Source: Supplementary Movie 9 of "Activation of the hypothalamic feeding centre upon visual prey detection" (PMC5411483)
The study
The authors image neuronal activity in previously unfed zebrafish larvae, free-swimming or held in agarose, while live paramecia (prey) or moving spots are shown. They also ablate or silence labelled cells to test their part in feeding.

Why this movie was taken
To record two brain areas at once in the same animal. The larva carries UAS:GCaMP6s (calcium sensor, brighter when calcium rises) driven by two Gal4 lines: gSAIzGFFM119B, which labels pretectal cells plus other areas including forebrain, optic tectum and cerebellum, and hspGFFDMC76A, which labels the inferior lobes of the hypothalamus and also skin. The body is held in agarose, with the head freed so that one paramecium can swim around it. Epifluorescence, single view, head up; the methods give 33.33 frames per second for such recordings. An opening greyscale card marks the pretectum and inferior lobes in yellow on both sides. Later frames are pseudo-coloured (dark blue low, yellow-white high), probably showing fluorescence change; the exact measure, larval age, scale and playback speed are not given. The small elongated moving object is presumably the paramecium.

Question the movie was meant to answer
How does calcium behave in the pretectum and inferior lobes, on each side, as the paramecium moves around the larva?

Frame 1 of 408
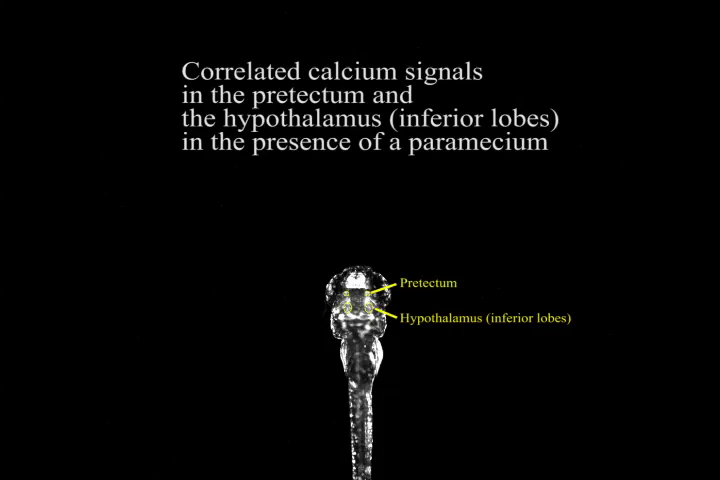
This larva's prey-detection circuit links its eyes to a centre associated with feeding. In zebrafish, retinal ganglion cell axons cross the midline, so a small moving target seen by one eye mainly drives the opposite pretectum and tectum (PMC7561350). The study's own anatomical stack follows axons from these pretectal cells down to the inferior lobe. Cells labelled by the second line respond to prey cues (PMC6799978), but what that means is debated: much of the lobe is of midbrain origin, and some argue that its response to prey shows visual detection rather than feeding motivation (PMC6407210). The experiment asks whether calcium in the two areas rises together, and on which side, as a paramecium passes.

GCaMP6s here marks where the two Gal4 lines are expressed as well as how active the cells are, so one greyscale image cannot separate strong expression from firing. The forebrain between the eyes is brightest; behind it lie the small paired pretectal areas, then the larger outlined inferior lobes. The transverse band behind them is probably cerebellum, and the speckled outline of head and trunk fits labelled skin. The inferior lobes lie ventrally, so in epifluorescence their signal may include light from the overlying tectum and from the preglomerular nuclei, which the pretectal line also labels.

No paramecium is visible and this card shows no change over time, so it gives anatomy rather than a response. The "correlated" in its title is the authors' conclusion, still to be tested against the frames.

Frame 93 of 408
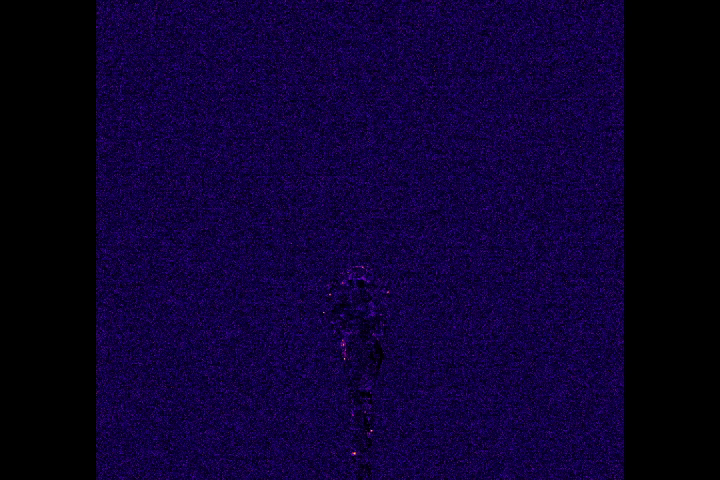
Both the pretectum and the inferior lobes are near baseline here, with no clear calcium rise on either side. The forebrain, brightest in the anatomical view, is now almost as dim as the background. This supports the idea that the display shows change in GCaMP6s fluorescence rather than total sensor, so strong expression no longer passes for activity. A faint patch near one inferior lobe is hardly above the surrounding flicker, too weak to call a response.

The sharpest spots lie along the edges of the head and trunk, where labelled skin is. One flank has a raised rim while the opposite flank is dark, which probably reflects a slight sideways shift of the body, though calcium changes in skin cells could add to isolated spots.

No paramecium can be identified around the head. The quiet state fits a circuit without an effective prey stimulus, and gives a reference for later rises, but does not yet test the correlation.

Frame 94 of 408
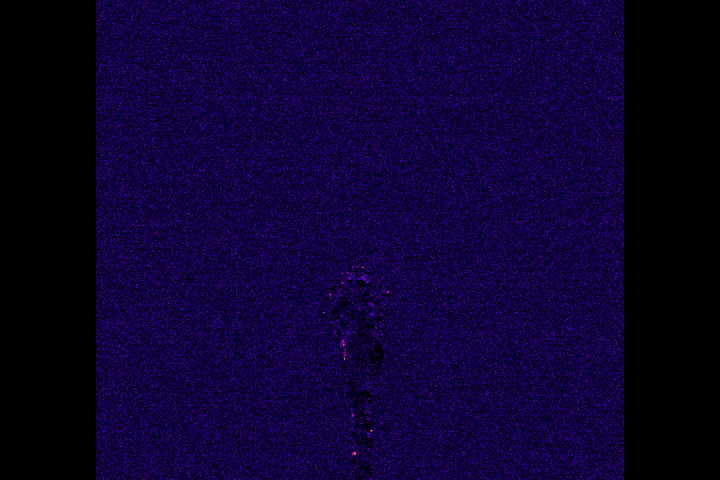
Neither the pretectum nor the inferior lobes shows a calcium response over this single-frame step, and no paramecium can be identified near the head. If movie frames match camera frames, only about 30 ms has passed. GCaMP6s generally takes longer than that to build to a peak and far longer to decay, so a real response should grow over several frames rather than appear in one.

The faint patch near one inferior lobe is still there, as are weak patches at the front of the head, so they are probably not pure pixel noise. None clearly strengthens, however, and a small lasting offset from the reference image, or weak ongoing activity, would explain them equally well. The points along the head and trunk edges also keep their places, which fits fixed, labelled skin and argues against brief skin-cell calcium flashes on this timescale. The circuit remains at its quiet reference level.

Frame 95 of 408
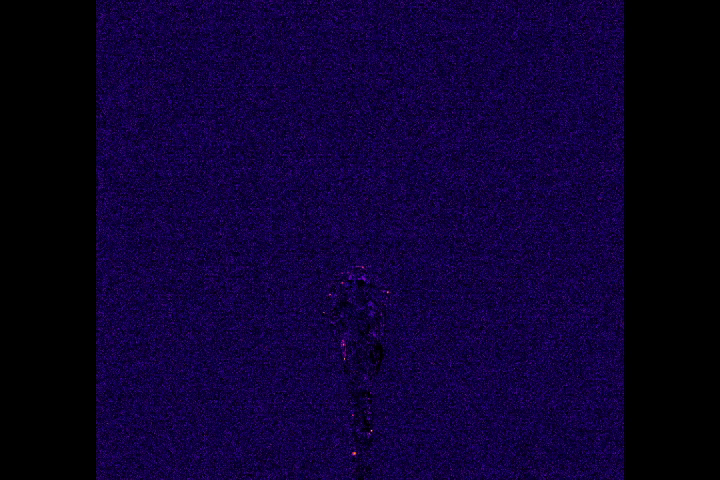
The pretectum and inferior lobes remain at their quiet level on both sides, and no paramecium can be identified near the head. The weak patches beside one inferior lobe and at the front of the head hold their places for a third frame but do not clearly brighten or spread. A prey-driven calcium rise would probably be building by now if it had begun at frame 93, although three frames cover less than a tenth of a second if movie frames match camera frames, so a very small or slow rise cannot be excluded.

The points along the head edge vary slightly in brightness without moving, within the frame-to-frame flicker, so they give no evidence of skin-cell calcium signals. The raised rim on one flank and dark area on the other also persist, as expected if the body sits slightly off its reference position rather than twitching now.

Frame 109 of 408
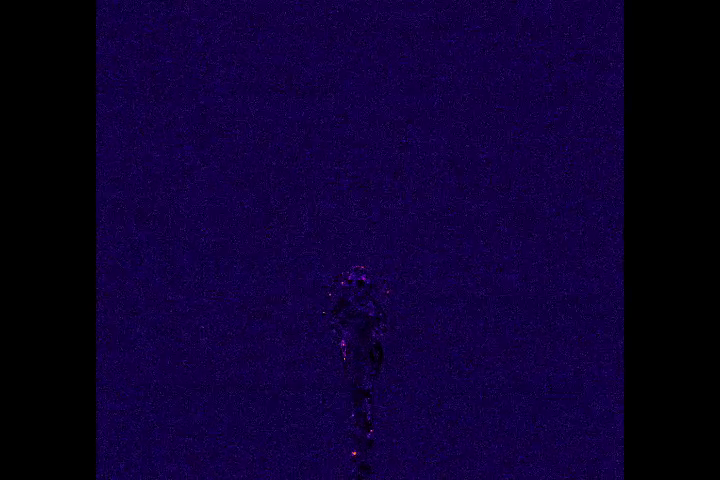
The pretectum and inferior lobes stay quiet on both sides through these 14 frames, about 0.4 s if movie frames match camera frames. That is long enough for a sizeable prey-driven GCaMP6s rise to become visible, so this is stronger evidence of rest than the three earlier single-frame steps. The faint patch beside one inferior lobe neither grows nor spreads and is, if anything, weaker, which argues against it being the start of a response.

The paired patches at the front of the head stand out a little more, but mostly because the background flicker has smoothed out, probably through video compression, so they do not show forebrain activation. The bright points in the labelled skin and the uneven flanks also hold their places, so the larva makes no visible movement. No paramecium can be identified, and the circuit still appears to lack an effective prey stimulus.

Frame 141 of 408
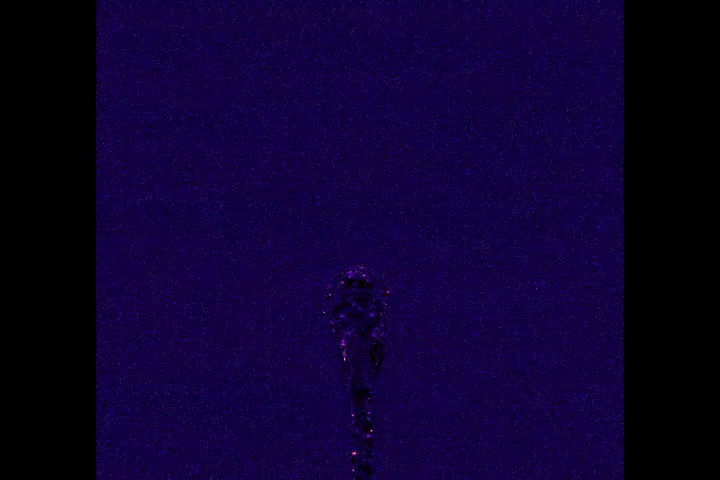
The larva probably makes a small head movement in this interval, with no clear prey response. Between frames 120 and 125 the margin of the head brightens on both sides and around the snout, then fades gradually towards frame 141, while the trunk held in agarose keeps its pattern. A brief lift, tilt or expansion of the freed head, perhaps with eye or jaw motion, would shift labelled skin against the reference image and produce such a rim. A calcium rise in the skin cells is possible, but one confined to the outline on both sides at once is less likely.

By frame 141 two weak patches lie on either side of the midline, near the inferior lobes. Their pairing could mean slight activity on both sides, but they appear after the head disturbance and are close to the background, so a small lasting change in position or focus explains them as well. The pretectum shows no distinct rise and no paramecium can be identified, so linked activity is still untested.

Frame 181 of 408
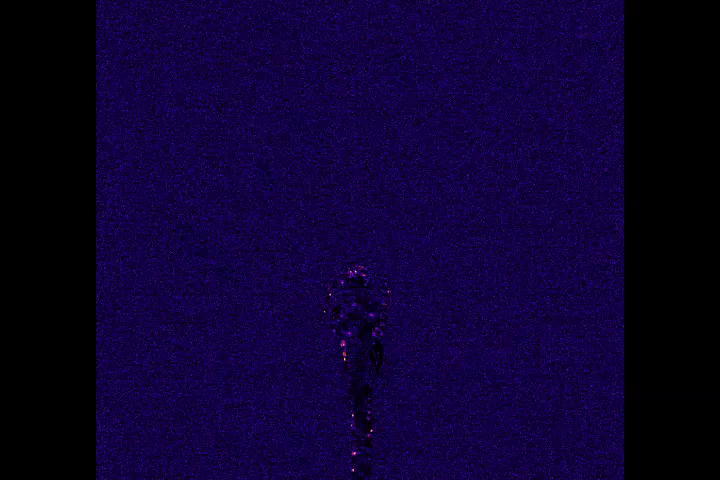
The larva's head probably makes a second small movement here, still without a clear prey response. The labelled skin forms a rim along both sides of the head and the snout between frames 161 and 168, then fades by frame 181, while the trunk in the agarose stays put. This repeats the earlier episode after roughly 40 frames, or just over a second if movie frames match camera frames. The repetition strengthens the movement reading. Jaw or gill-cover motion is a plausible cause, but the frames do not show which part moves.

The two weak patches near the inferior lobes follow the same cycle. Both dim before this movement, then brighten again after it on both sides, as they did after the first. That ties them to a small change of head position or focus, or less likely to activity linked to the movement itself, rather than to a GCaMP6s response building in the lobes. The outlined pretectum and lobes show no convincing paired rise. With no identifiable paramecium, linked activity remains untested.

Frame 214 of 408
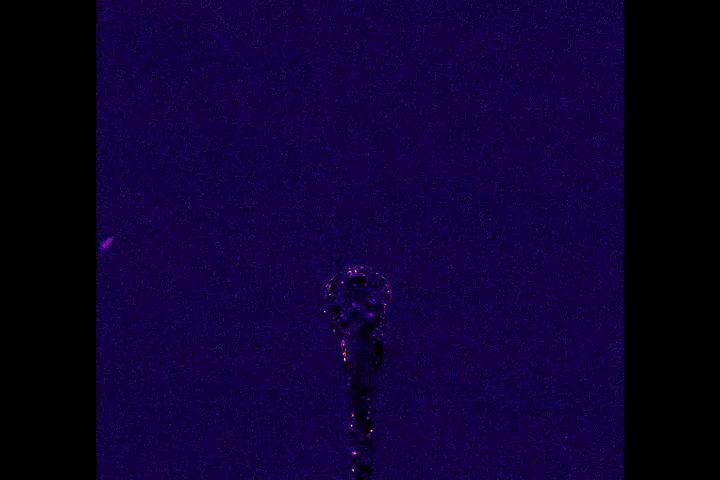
A prey stimulus enters the recorded field for the first time, and the larva's tectum opposite it probably begins to respond. The presumed paramecium appears at the field edge by frame 209 and is fully in view by frame 214, about four head-widths away and 80° off the heading, on the side of the larva's raised flank. From the eye on that side it would span only about 3–4°, small enough to be plausible as prey. On the opposite side of the brain, just behind and lateral to the outlined pretectum, a faint broad patch rises above its earlier range from about frames 203–205. Crossed retinal input to the tectum fits this place and side, and the larva could already see prey just outside the field. The outlined pretectum and inferior lobes show no rise.

The skin rim around the head returns from about frame 209, some 45 frames after the last episode. The tectal patch starts several frames before it, so movement does not easily explain the onset, although the signal is still weak. The rim's earlier recurrence without visible prey favours repeated jaw or gill-cover motion over a reaction to the paramecium.

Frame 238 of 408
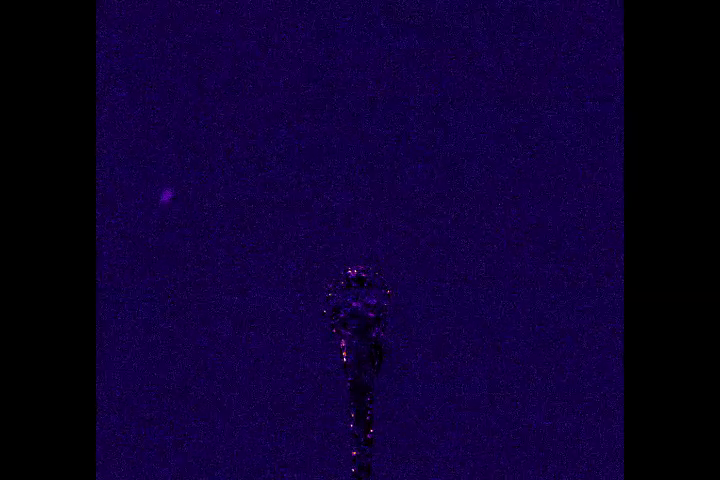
The larva's tectum opposite the prey continues a weak rise as the paramecium moves nearer and farther forward. The ciliate goes from about four to just over three head-widths away and from about 79° to 62° off the heading, slowing partway and turning to swim roughly parallel to the larva's body. It also dims and blurs, probably because it leaves the focal plane or rolls, so its real distance is less certain.

The broad patch on the side away from the prey, just behind the outlined pretectum, strengthens steadily while the skin rim fades, by about frame 226. It was already rising before that head movement, so a lasting shift is a poorer explanation than calcium entry driven by crossed retinal input. A weaker gain also appears in the same place on the prey side; in other work some tectal cells respond to the eye on their own side (PMC7550190). The midline patch creeps up too, but it has done so since before any prey was in view, so it is not a prey response. The paired patches near the inferior lobes dim again after the head movement, so there is no linked rise in the lobes yet.

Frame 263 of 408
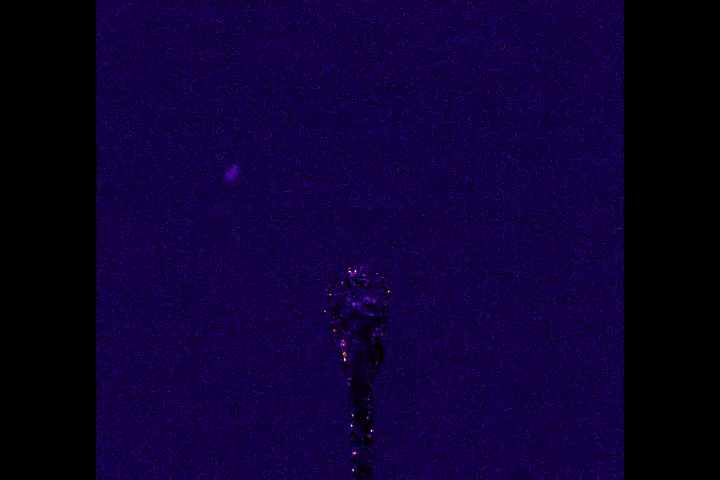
The larva's front tectum opposite the prey probably raises its calcium further, and the active spot shifts with the prey. The paramecium swims inward from just over three to just under three head-widths away, moving from roughly 62° to 45° off the larva's heading, then turns forward at the end. Meanwhile the broad patch on the far side becomes brighter, and its strongest part moves slightly forward and toward the midline. A visual map predicts this, because prey nearer the front is represented farther forward in the tectum (PMC7550190). No obvious skin rim appears around the head, so movement is a poor explanation. The peak lies just behind the outlined pretectum and its light falls off steadily toward it, so tectum is more likely than pretectum.

The midline patch keeps the slow, even climb it had before prey arrived, which suggests drift or another source. Both patches near the inferior lobes fade, as they did between earlier head movements, so they do not signal a feeding-centre response. Either the visual drive is still too weak to recruit the lobes, or prey must lie elsewhere. Spots in the forebrain come up late in the interval, which activity or a small shift of this very bright area could both explain.

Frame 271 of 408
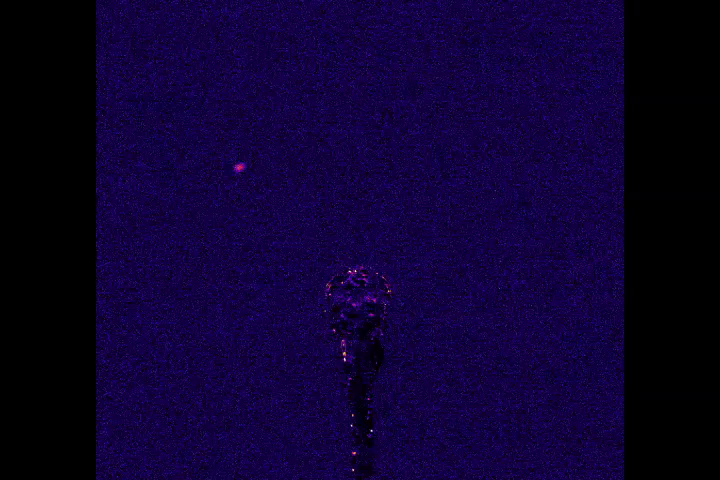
The larva's front tectum opposite the prey keeps its weak response, but another small head movement confounds this interval. The labelled skin rim returns on both sides of the head from about frame 266. The tectal patch gains only a little, so the rise that was under way before the rim is maintained rather than transformed. The compact patches near the inferior lobes brighten on both sides, as they have after each earlier head movement. Pretectal drive to one lobe would not predict that, so they are better explained by motion against the reference image. The noise is sharper in the last frame, which exaggerates contrast. Forebrain spots that began to strengthen before the rim are also brighter, without a clear cause.

The rim recurs roughly 55 frames after the last episode, again favouring repeated jaw or gill-cover motion. Meanwhile the paramecium creeps forward and inward at just under three head-widths. It becomes compact and brighter, probably by rolling or entering focus, so its distance from the eye barely changes.

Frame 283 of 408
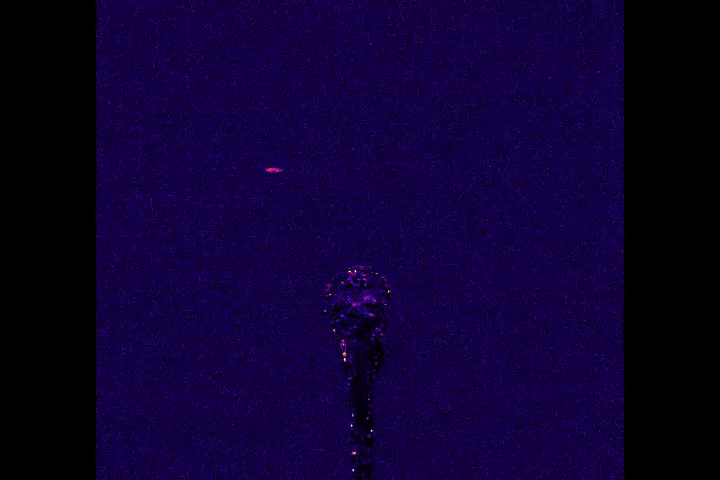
The larva's front tectum opposite the prey now probably carries a real, though modest, calcium rise. The broad patch on that side becomes smoother and stronger as the skin rim fades, which favours calcium over head movement. The same area on the prey side gains too, but less, so the activity stays clearly lopsided, as crossed retinal input predicts. The patch still peaks just behind the outlined pretectum, where no separate spot stands out. The patches near the inferior lobes brighten together on both sides after the rim, as after earlier movements, so they give no evidence that the lobes are recruited.

The visual drive grows at the same time. The paramecium turns side-on and speeds up toward the larva's midline, from about 42° to 33° off its heading and from about 2.7 to 2.3 head-widths from the head's centre. Its image at the near eye lengthens from roughly 5° to 7–8° and sweeps at perhaps 25–30° per second if movie frames match camera frames, which plausibly recruits more motion-sensitive visual neurons.

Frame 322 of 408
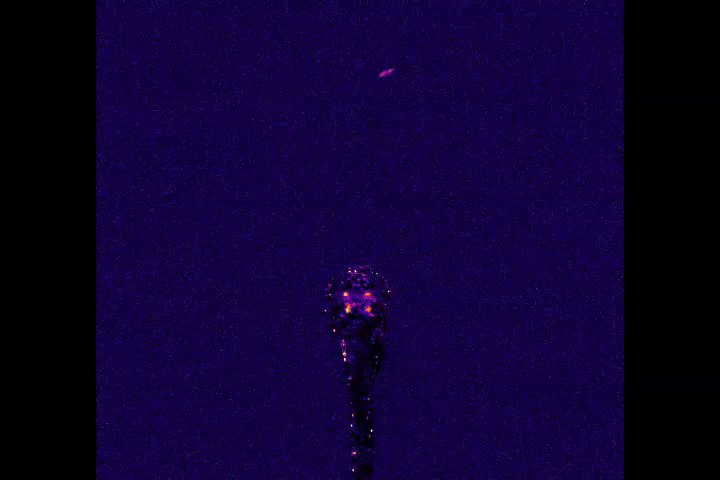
The larva now activates the pretectum and inferior lobes together, on both sides, in the first clear response. Four compact GCaMP6s rises leave baseline within a frame or two of each other around frames 309–310, reach about half their height by 314–317 and are still growing at 322. A skin rim does return at about frames 300–308, just before them. It fades as the spots strengthen, and earlier rims brought no such spots, so calcium is a much better explanation than head movement. The onsets are too close to show which area leads.

The paramecium makes its closest approach around frames 287–289, about two head-widths from the snout but still some 22–28° to one side, and only the tectum is active then. It crosses the midline near frame 311, when it is already receding at about two and a half head-widths, and by 322 it is just over three away and slightly to the other side. Frontal position therefore probably matters more here than nearness or image size. Prey ahead may reach both eyes, and crossed input would then recruit both pretecta, which probably drive the lobes. A hunting command could also contribute. No eye movement is visible, and in other work cells of this hypothalamic line respond to prey in paralysed larvae (PMC6799978), so moving the eyes is not required.

The far-side patch that preceded the response lies behind the new pretectal spot and rises little with it, so it was more likely tectum.

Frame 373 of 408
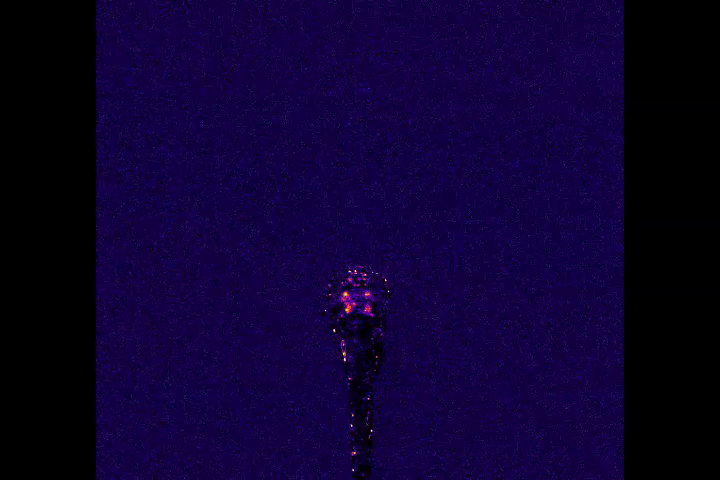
The pretectum and inferior lobes hold their shared response and then begin to dim together as the prey leaves. All four GCaMP6s spots are strongest around frames 331–349. The paramecium meanwhile recedes from just over three to about four and a half head-widths ahead of the snout, drifting from roughly 7° to 15° off the heading, and leaves the field near frame 345. By frame 373 the spots keep about two thirds to three quarters of their rise. Slow GCaMP6s decay could account for much of this persistence, as could continued firing or prey still visible to the larva outside the field. A skin rim appears at about frames 340–350, near the end of the plateau, without an obvious jump in the spots.

The stronger pretectal and lobe signals lie on the same side, opposite the departing prey. Crossed retinal input and same-side pretectal drive to the lobe would explain this, although unequal sensor expression or focus could too. The two tecta change places: the patch that was active during the prey's approach fades, while its counterpart behind the stronger pretectal spot gains and holds. Prey that has crossed to the other side of the visual field would produce this exchange through the crossed retinal map. Small forebrain spots also sharpen, but are too weak to separate from a positional offset.

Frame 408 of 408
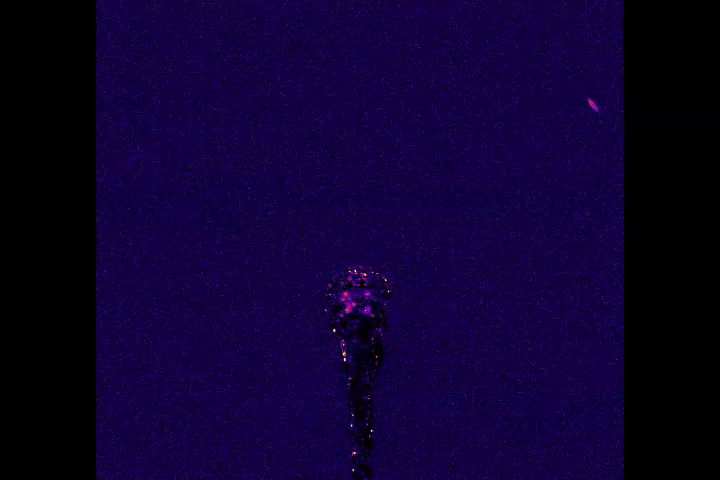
The pretectum and inferior lobes keep dimming together on both sides, and the returning paramecium does not visibly reactivate them. The decline over about a second, if movie frames match camera frames, fits GCaMP6s decay after firing falls, although all four areas remain above baseline and the side opposite the prey stays stronger. A head-skin rim returns around frames 379–391, but the fading continues as it weakens, so movement alone is an unlikely cause.

The paramecium is back in the field by frame 391, on the side where it left. It moves from about 38° to 51° off the heading, roughly five head-widths away. This weaker, more lateral stimulus supports a need for frontal or nearer prey, though half a second, residual calcium or adaptation could hide a small response. The patch just inside the stronger lobe barely fades, so it probably has another source.

Overall, the two areas rose and fell together in one clear episode, which supports correlation but does not show that one drives the other.

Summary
The larva's eyes send crossed input to visual areas, including the tectum and pretectum; pretectal cells project to the inferior lobes, which are linked to feeding although their exact role is debated (PMC6407210). Pretectum and lobes stay near baseline with no prey identified (frames 93–181). The presumed paramecium enters by frame 209 and approaches from one side. A weak rise begins opposite it at about frames 203–205, just behind the outlined pretectum, and grows through 283, moving forward and toward the midline as the prey comes round to the front; it is probably tectal. The prey passes closest, about two head-widths from the snout, near frames 287–289 but to one side. Pretectum and inferior lobes brighten together on both sides only at 309–310, as it crosses the midline (frame 311) about two and a half head-widths ahead and already receding. They peak around frames 331–349, roughly 0.6–1.2 seconds after onset if movie frames match camera frames, then fade together but remain above baseline at frame 408. The signals are stronger opposite the departing prey. This fits prey ahead recruiting both pretecta, which probably drive the lobes, with slow GCaMP6s decay prolonging the signal. Repeated head-skin rims, probably movement, complicate weaker changes.

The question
The movie answers partly. Calcium in the pretectum and inferior lobes rises and falls together on both sides in one clear episode: absent at 283, starting at 309–310, strong at 322–349, fading at 373–408. The rise coincides with prey crossing ahead, not with its earlier and nearer lateral path. Both areas are stronger on the same side, opposite the departing paramecium, as crossed vision predicts, but unequal expression or focus could contribute. The prey's return, distant and lateral (385–408), gives no visible new rise. One pass in one larva, with onsets within a frame or two of each other, cannot show which area leads or whether one drives the other, and ventral lobe signals may include overlying light.

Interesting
1. The probable tectal rise precedes the pretectum–lobe response by about 100 frames. Its active spot moves forward with the prey, and it then fades while the opposite tectum gains after the prey crosses, as a crossed visual map predicts. The tectum may therefore report lateral prey while the pretectum–lobe pathway favours frontal prey. Moderate confidence in the order and the map, low in the frontal rule: in another recording from this study the lobes begin to respond with prey roughly 20° to one side and stay active as it moves lateral. Test: two-photon imaging with spots varied independently in angle, distance and size.

2. Head-skin rims recur through the whole recording, starting near frames 122, 164, 209, 267, 300, 340 and 379, or every 33–58 frames (about 1–1.7 s if movie frames match camera frames). They do not pause during the response, so a steady jaw or gill-cover movement is more likely than a reaction to prey. High confidence in the recurrence, low in its cause. Test: side-view high-speed video with and without prey.

3. Weak patches are not all alike. The pair near the inferior lobes brightens after each rim on both sides, so it is probably a movement artefact or movement-linked activity. The midline patch climbs slowly from before prey entry and barely fades by 408; it could be drift, an offset or a slowly active group. Low confidence in prey-related activity in either. Test: add a calcium-insensitive red label and motion correction, then image in depth.

